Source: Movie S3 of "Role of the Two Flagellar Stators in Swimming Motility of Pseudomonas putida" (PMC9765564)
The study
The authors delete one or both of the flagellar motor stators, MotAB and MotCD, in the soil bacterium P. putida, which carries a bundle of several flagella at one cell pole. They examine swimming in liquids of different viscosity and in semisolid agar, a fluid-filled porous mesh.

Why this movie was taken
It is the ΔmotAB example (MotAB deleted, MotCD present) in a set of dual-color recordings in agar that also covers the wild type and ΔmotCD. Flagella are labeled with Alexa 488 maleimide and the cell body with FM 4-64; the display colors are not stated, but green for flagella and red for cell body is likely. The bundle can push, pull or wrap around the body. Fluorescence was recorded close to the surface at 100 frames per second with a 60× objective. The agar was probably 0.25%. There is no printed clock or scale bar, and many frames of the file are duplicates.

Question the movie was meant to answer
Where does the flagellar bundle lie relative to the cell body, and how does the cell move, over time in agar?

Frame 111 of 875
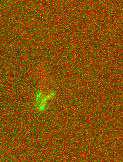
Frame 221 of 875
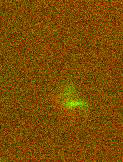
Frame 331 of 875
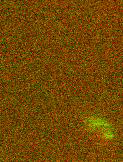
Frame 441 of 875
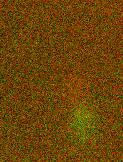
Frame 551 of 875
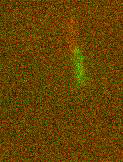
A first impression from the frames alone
Wrapped bundle keeps cycling against a blocked body, then slows and collapses into a compact ring before the cell backs out. The notes record that the filament pattern over the body repeats every four to six frames while the cell makes no advance, then slows for a few frames. The tiles show the same two-segment form at 300 and 350 with an arch between them (325, 331), in almost the same place, and a closed ring at the pole at 375. Sustained torque with no translation is expected of a screw slipping in a blocked pore. The unexplained part is what ends it. A slowdown before unwrapping could be an ordinary switch transition, or prolonged load could itself raise the chance of a switch. Published work on P. aeruginosa credits MotCD with better engagement under load (PMC11633141); a link to this stall is inference.

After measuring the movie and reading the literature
Stuck bacterium unwraps its flagella and backs out
In one cell, a bacterium stalled in soft agar keeps its wrapped flagella turning for about 0.4 s, then the pattern abruptly slows, the flagella form a ring at one pole and the cell backs out, much as already described for the change from wrapped to pushing swimming; whether the stall caused the change is untested.

Two things cannot be settled with these files. The direction in which the flagella turn was never measured directly, because they turn about as fast as the camera can sample. And whether the stall caused the escape cannot be tested on one stall in one cell.

What is seen is this. The cell swims wrapped in its flagella, then halts: between file frames 287 and 361 (about 0.37 s) it moves at 1-4 um/s, after 11-20 um/s. The filament pattern keeps changing, with successive images anticorrelated (about -0.5; background -0.10). Apparent rates are 35-45 Hz in advance and 34-50 Hz in the stall, two of these windows not above a shuffle null. The apparent wave runs toward the leading pole, opposite to a propelling screw, so the true rate is probably 50-65 Hz folded by the camera. On that reading the rate might fall modestly during the stall; the windows are too few and too uneven to tell.

The last slow-down is a step, not a long run-down: correlation jumps from -0.56 to +0.24 and +0.71 at 361. The body withdraws from about 365-369, before the ring at 373-377. The ring thus belongs to the retreat, and the slow frames are most likely the start of reversed rotation.

Three exits from wrapping are on film, in two cells. All three pass through a compact coil at the pole before the bundle stretches out. Only one follows a clear stall with fast cycling, only one shows prompt retreat, and only one a closed ring. In the first episode a slow crest moves toward the flagellated pole while the body stays put. In the delta-motCD cell the body first creeps forward, then sits still beside the coil, before leaving; a motor pause fits that as well as a reversal. The coil is therefore not special to MotCD-only motors, but the three exits are not identical.

The sequence is in print for this species: a change of rotation direction, a loop growing near the hook, then a whip-like extension into pushing. Escape from gel traps by reversal is published by the same laboratory. The source paper counts the modes and suggests that wrapping helps escape, but its agar figure shows no unwrapping or rotation rate.

What remains is a filmed example in gel and an open question about load. It needs many stalled and advancing cells, several hundred frames per second, and a strain that cannot switch.

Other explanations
Rivals overlap, so figures do not add to 100%.
1. Load raises the chance of a switch (first reader): about 12% as a contributing cause. For: the switch follows the stall, 1 of 3 exits. Against: 2 of 3 exits lack such a stall (7.5 um/s at 77-97 in S3 episode 1; S4 body still moving forward at 59-65). PMC8440544, abstract only, reports load inhibits switching in E. coli. One stall gives no rate.
2. Gradual slowing or stator change under load before the switch: about 12%. For: if the rate is aliased, apparent 35-41 Hz in advance and 46-50 Hz in two of three stall windows would mean a true fall from about 59-65 to 50-54 Hz. Against: not monotone (the third stall window gives 34 Hz, not above null), windows are 0.2 s, and the final slow-down is a step. Not excluded.
3. Brief motor pause, then switch: about 25%. Stops in rotation are described in P. putida; 361-367 could be a 30-40 ms near-pause, and S4's still coil at 77-95 could be a pause. Compatible with the main explanation.
4. Rotation speeding toward 100 Hz and only looking slow: about 4%. Against: the slow phase runs continuously into visible unwrapping and retreat.
5. Tilt or defocus makes the closed ring: about 15% for the closed outline (1 of 3 exits); a compact coil is seen in 3 of 3.

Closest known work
Nearest: PMC5711944 (opened; its videos and figures not seen). Same species; wrapped-to-push by change of rotation direction, loop near the hook, whip-like extension; 50 Hz wrapped in stuck cells; rotation pauses. Differs: liquid or glass-stuck cells, not agar, not this mutant. Left as new: only one filmed example of that transition after a stall in gel in a MotCD-only cell.
PMC12205082 (opened): same lab, P. putida in agar; trapped cells often leave by reversal, proposed to be an active turn with flagellar rearrangement; includes both stator mutants. Differs: trajectories, no bundle filmed during escape.
PMC12820085 (opened): Caballeronia in 1-um passages, wrapped one way and unwrapped the other after motor reversal.
PMC6299084 (opened): Shewanella screw motility as proposed escape from traps.
PMC11633141 (opened): P. aeruginosa MotCD catch-bond load dependence; no wrapped-mode exit in the passages read.
PMC8440544 (abstract opening only): load inhibits switching in E. coli, with CheY-P compensation.

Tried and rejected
Phase tracking by two principal components was too noisy because three carry the signal. Apparent wave direction taken as true: rejected because it contradicts the swimming direction; a synthetic control shows 36 Hz one way and 64 Hz the other way look alike at 100 fps. Peak brightness as a test of exposure blur did not separate fast from slow phases. Slow-crest tracking failed in episode 2 but worked in episode 1. Frequency estimates in S4 were unusable once the coil left the body. My earlier wording that the rate stays about the same through the stall is withdrawn: it ignored that an aliased rate could have fallen. No duplicates were found among held frames.

